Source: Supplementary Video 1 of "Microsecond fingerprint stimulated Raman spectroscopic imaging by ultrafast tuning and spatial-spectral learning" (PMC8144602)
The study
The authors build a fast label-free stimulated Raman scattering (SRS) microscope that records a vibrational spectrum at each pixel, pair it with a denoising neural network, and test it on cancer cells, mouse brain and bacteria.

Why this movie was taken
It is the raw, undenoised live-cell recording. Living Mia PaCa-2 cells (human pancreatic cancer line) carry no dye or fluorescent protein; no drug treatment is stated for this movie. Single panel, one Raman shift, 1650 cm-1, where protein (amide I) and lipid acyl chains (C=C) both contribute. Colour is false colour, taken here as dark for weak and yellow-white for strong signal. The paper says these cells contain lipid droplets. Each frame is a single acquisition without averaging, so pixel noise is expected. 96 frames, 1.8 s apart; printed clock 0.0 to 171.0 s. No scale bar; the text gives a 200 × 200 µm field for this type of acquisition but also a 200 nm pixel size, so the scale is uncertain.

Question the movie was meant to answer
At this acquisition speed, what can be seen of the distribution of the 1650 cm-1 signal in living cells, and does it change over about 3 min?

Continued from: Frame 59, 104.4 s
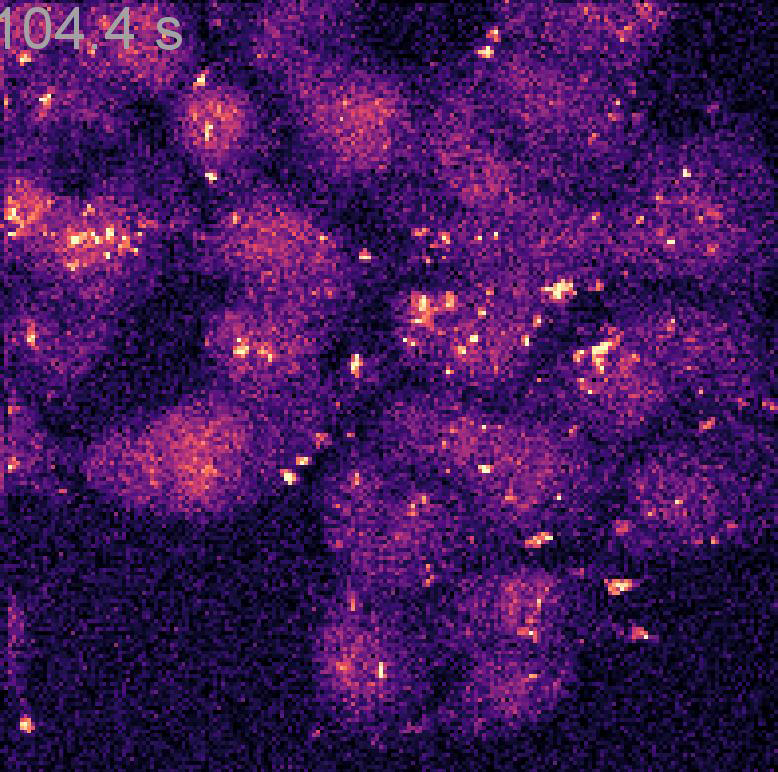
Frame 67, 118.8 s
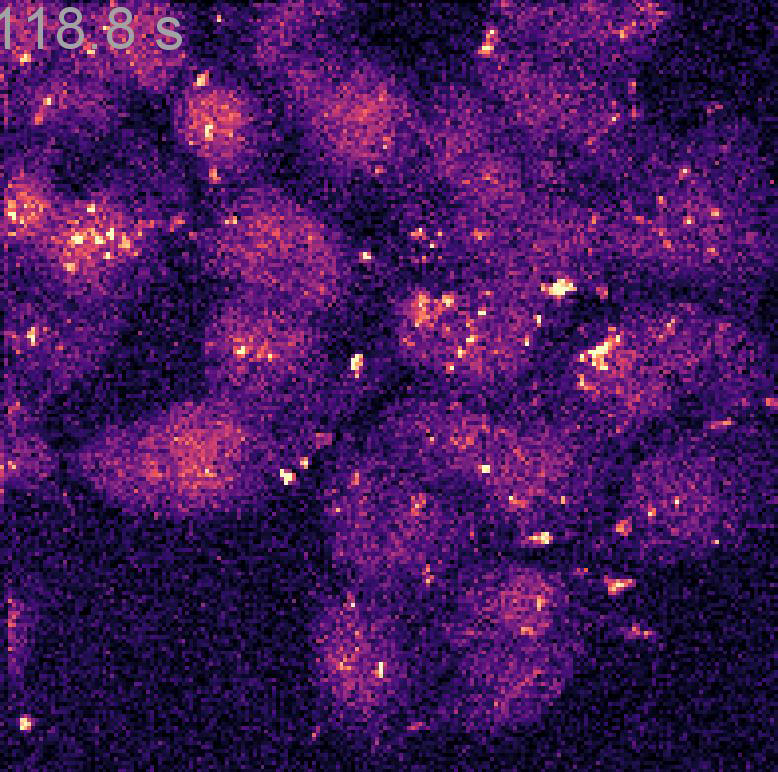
The far-right particle sets off again, now outward along the same seam. After holding still for the first few acquisitions, it covers about 15% of a cell width in the last seven seconds. With the earlier outward and inward movements, this makes back-and-forth transport along one track more plausible than one-way drift, although passive motion in a narrow gap remains possible.

On the beaded line from the left droplet-rich cell, two separate beads become distinct, and the outer one has shifted a little toward that cell. The cells themselves stay anchored. The large cell's tapered left end weakens slightly, its margin against the medium does not advance, and the signal-poor seam above the right-hand cell is unchanged.

The right-hand cell's droplet group opens rather than tightens: its slanted upper spot gains a strong lower spot and a side arm, as expected for separate droplets changing spacing or depth. The second spot in the cell above the large cell weakens a little, as expected for a droplet leaving focus. The two strong gap spots stay fixed, as attached structures would.

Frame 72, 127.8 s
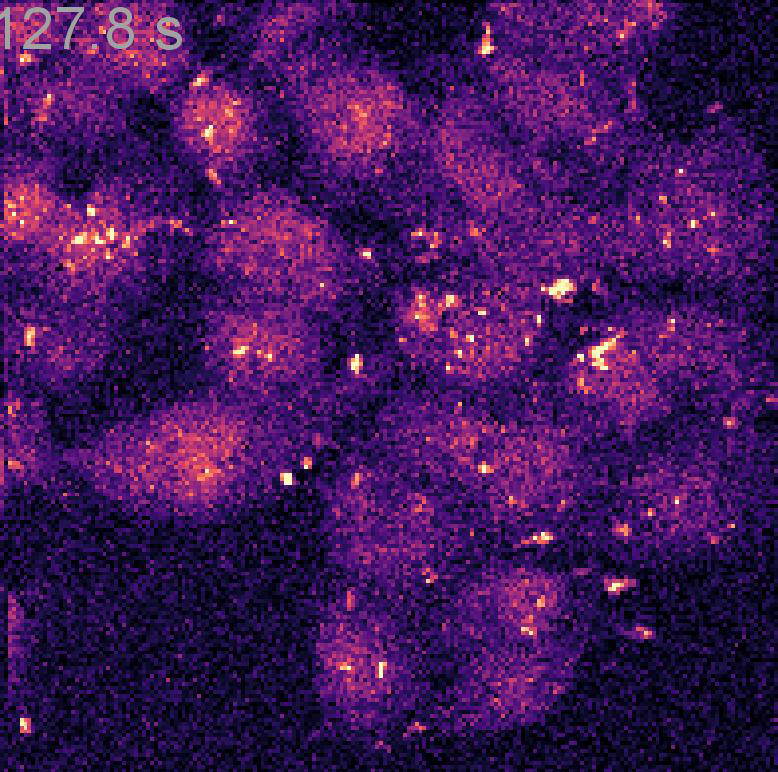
The far-right particle completes its outward move and stops close to where it lay at the start of the recording. It has therefore gone out, back and out again along one seam, with pauses between, as bidirectional cargo does in other cells (PMC3815211). Nothing here labels microtubules or motors, so the mechanism remains a guess.

The beaded line from the left droplet-rich cell becomes more continuous and gently arched, with its beads slightly closer to that cell. The large cell's tapered left end becomes longer and finer, while its margin against the medium does not advance. The streaks below the two lowest cells do not change with them, so a shared focal-plane shift is not required. A small movement of each extension, or of the material in it, would also fit.

The right-hand cell's droplets remain in an open, hooked group with a strong lower spot, so they stay separate while confined to one region. The two strong gap spots hold their spacing, again consistent with attachment, while the third, outermost spot of that row remains weak.

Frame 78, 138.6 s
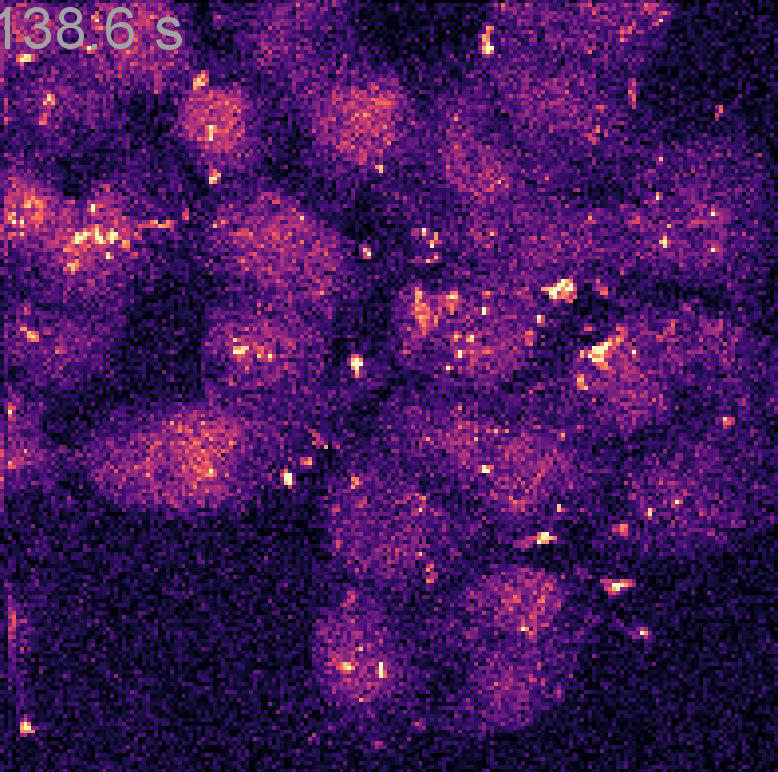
The beaded line from the left droplet-rich cell draws back toward that cell, with its outer beads closing up on the base segment. The large cell's fine left tip stays in place and the streaks below the two lowest cells do not weaken, so a focal-plane shift is a poor explanation. Transport of beads along the extension, or shortening of the extension itself, fits better, but without a membrane label they cannot be told apart. One small bead remains visible away from the shortened end. The cells stay anchored, and the large cell's margin holds.

In the right-hand cell, the hooked group gathers into a thicker spot with a thin side branch, and a separate lower spot strengthens, again fitting droplets that crowd without lasting fusion. A bead just outside this cell's upper margin brightens strongly in the last acquisitions, probably entering focus. A thin slanted streak begins to show beyond the gap row and may be part of an attached cell extension. The two strong gap spots beside it keep their spacing. The far-right particle rests in its new position.

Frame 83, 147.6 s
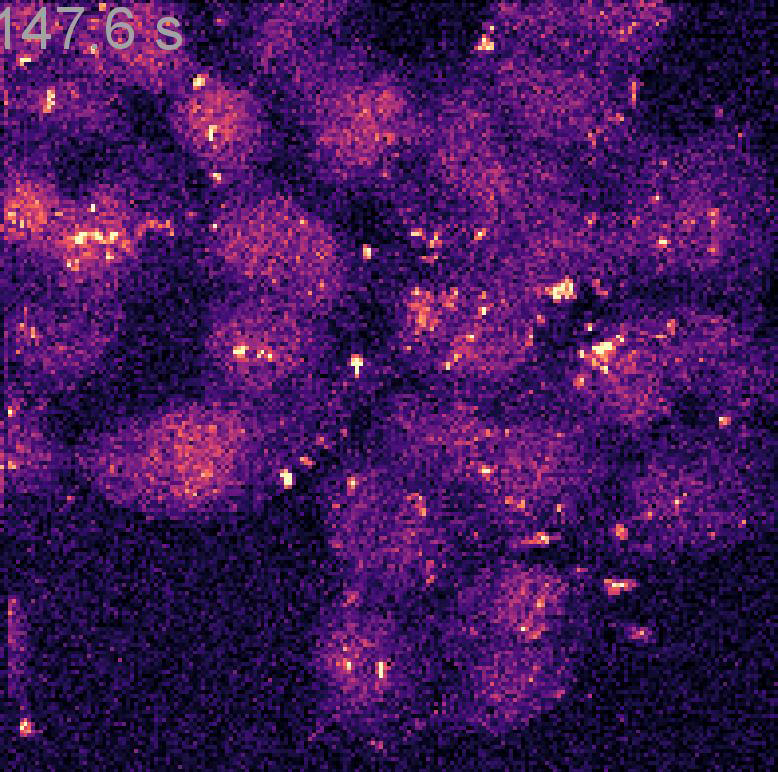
The cells stay anchored, while material continues to shift along the beaded extension. The short, curved segment attached to the left droplet-rich cell brightens. At the other end, a bright bead stands just off the neighbouring cell's margin, in the gap the line spans, having edged out from that margin. In other cells, thin intercellular bridges can carry lipid droplets (PMC4476149). Here no bead is seen to pass from one cell to the other, so exchange is only a possibility.

The two lowest cells keep their outlines. The large cell's tapered left end weakens slightly and its margin against the medium holds, so its cell body neither advances nor retreats detectably.

In the right-hand cell, the probable lipid droplets gather into a compact slanted cluster with a short tail. A bead just outside its upper margin stays strong; it was not seen leaving the cluster, so it may be a separate droplet or vesicle in focus. The slanted streak beyond the gap row strengthens as spots roughly in line. This fits a beaded extension, though attached lipid-rich debris remains possible. The far-right particle does not move.

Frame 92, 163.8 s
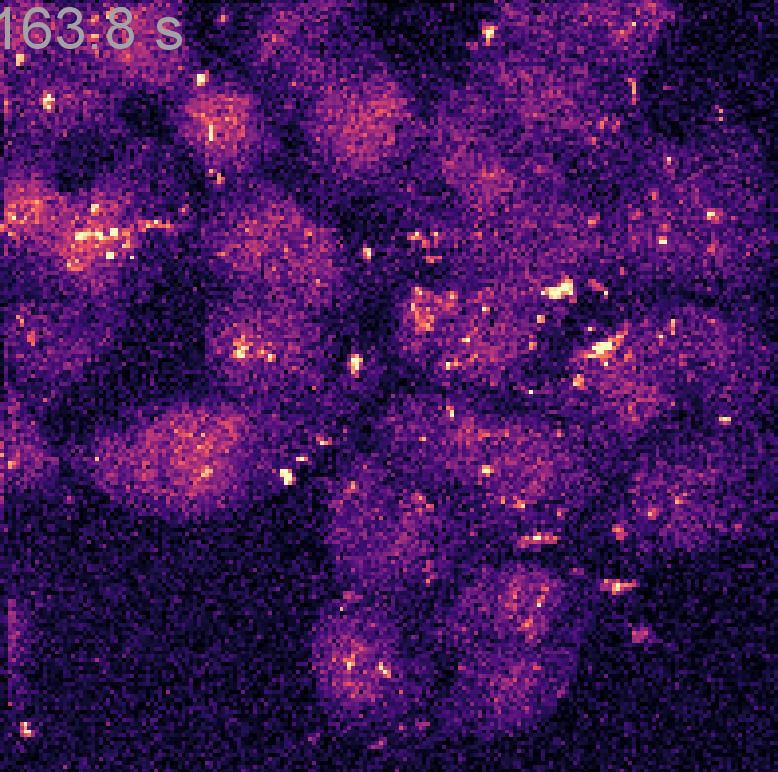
The segment of the beaded line attached to the left droplet-rich cell becomes straighter and clearly brighter, while the signal of the cells around it does not rise. Beads drawn in along the extension may be collecting there, or the segment may be settling into focus; net lipid synthesis is unlikely in about 16 s. The bead near the neighbouring cell fades early in this interval, and another stands apart beyond the segment's end.

The cells stay anchored. The two lowest cells keep their outlines, and the large cell's margin against the medium holds. A streak beneath the lowest-left cell weakens as the beaded segment brightens, which again argues against one shared change of focus.

Probable lipid droplets keep rearranging locally. In the right-hand cell, the cluster loses its downward tail and draws into a slanted streak, and the bead outside its upper margin fades. Inside the large cell, the weak spot becomes a short slanted streak that lasts through several acquisitions, perhaps neighbouring droplets entering focus rather than new lipid. The outermost spot of the gap row becomes strong again while the other two keep their places, as attached structures passing in and out of focus separately would.

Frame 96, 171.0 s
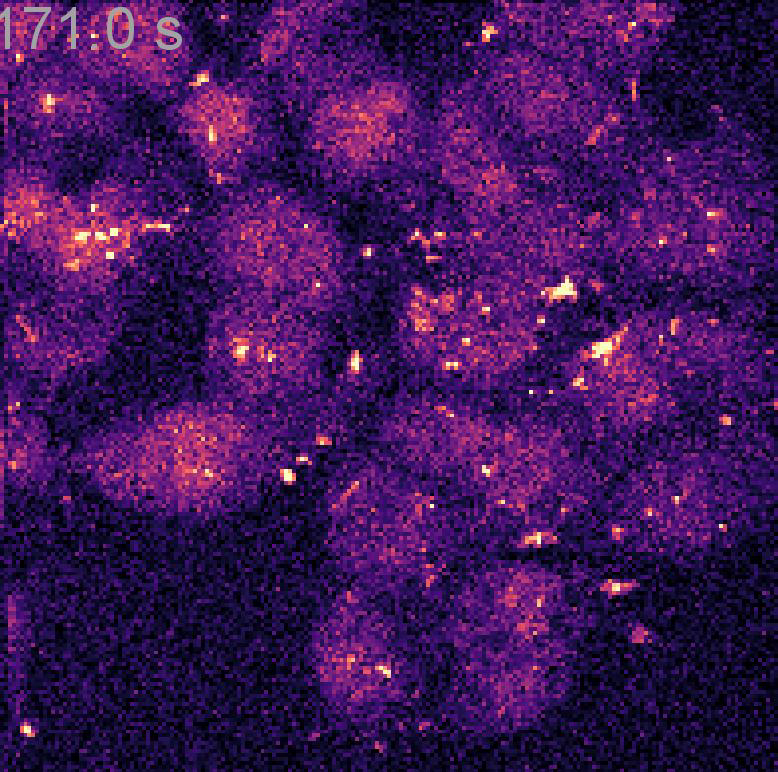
The cells end the recording anchored, with probable lipid droplets still reshuffling locally. Inside the large cell, the short slanted streak draws back into a compact spot, fitting neighbouring droplets shifting in depth or spacing rather than new lipid. In the lowest-left cell, one of the paired droplets fades while its neighbour persists, so droplets probably move individually. The right-hand cell's slanted cluster mostly holds.

The segment of the beaded line attached to the left droplet-rich cell strengthens further into a short bright bar, its strongest state in the recording, with one bead apart beyond its end. Lipid-rich material has probably gathered there, although better focus could contribute. The far-right particle stays where its last run ended.

The gap row, the signal-poor pockets and the cells' margins show no clear change. Across the three minutes, the 1650 cm-1 signal shows stable cells with local, largely reversible rearrangement of droplets. The exceptions are back-and-forth movement of one particle along a seam between cells and bead movement along a thin extension. There is no detectable cell migration.

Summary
Living Mia PaCa-2 cells fill their bodies with protein, giving a broad 1650 cm-1 signal. Compact stronger spots are probably lipid droplets or other lipid-rich particles. At 0.0 s the cells already differ in droplet load, and this pattern largely persists to 171.0 s. The cells stay anchored throughout. In the right-hand cell, a dense droplet group loosens into a chain (19.8 to 39.6 s), gathers at its top (66.6 s), opens into a hook (77.4 and 127.8 s) and ends as a slanted cluster, probably through crowded jostling and depth changes. A far-right particle between two cells moves outward by about a fifth of a cell width (19.8 to 39.6 s) and pauses. It fades, and a spot probably the same appears a quarter to a third of a cell width farther inward (95.4 to 104.4 s); this moves outward to near the starting place (118.8 to 127.8 s). On a beaded line from the left droplet-rich cell, beads close in toward that cell (104.4 to 138.6 s) and the attached segment then brightens (147.6 to 171.0 s). Thin cell parts change separately, so one focal shift does not explain them. Gap spots mostly stay in place, suggesting attachment, although one fades and returns.

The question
The movie answers this largely. Single acquisitions show cell bodies, signal-poor gaps and strong droplet-like spots, but noise hides nuclei and many cell borders (0.0 s). The overall distribution is stable: the same cells and most droplet-rich regions are recognisable at 0.0, 86.4 and 171.0 s. Locally it does change, in the right-hand cell's cluster (compare 0.0, 39.6, 127.8 and 171.0 s), the far-right seam and the beaded line. Attached spots keep their sharpness, so large focal shifts are unlikely, but single droplets can still change depth. One band cannot separate protein from lipid. The study's companion fatty acid and cholesterol maps of the same field mark the strong spots, while its protein map fills the cell bodies and is weak at most gap spots; this supports lipid-rich particles but not whether they lie inside cells. Fusion, synthesis and breakdown remain unresolved. There is no detectable cell migration.

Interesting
1. The far-right particle goes out, back and out again along one seam, with pauses. Known droplets show bidirectional runs and pauses and slow strongly when microtubules are removed (PMC3815211). Confidence is moderate for back-and-forth movement, because it is faint near 86 to 92 s, and low for motors. Faster imaging with a microtubule label, before and after nocodazole, would test this.

2. The left droplet-rich cell's beaded line may be a thin extension along which lipid-rich beads move. Other cells carry droplets in tunnelling nanotubes (PMC4476149). Confidence is moderate for a lasting structure with moving beads, and low for transfer between cells. Membrane dye, a neutral-lipid dye and fast z-stacks would test this.

3. Neighbouring cells differ strongly in droplet load, and the right-hand cell's droplets tighten and separate while staying in one region. Confidence is moderate for both, because a single plane may miss droplets, and low for any cause. C-H-band SRS in whole-cell volumes, with cell-cycle reporters for load, and three-dimensional tracking with latrunculin for caging, would help.

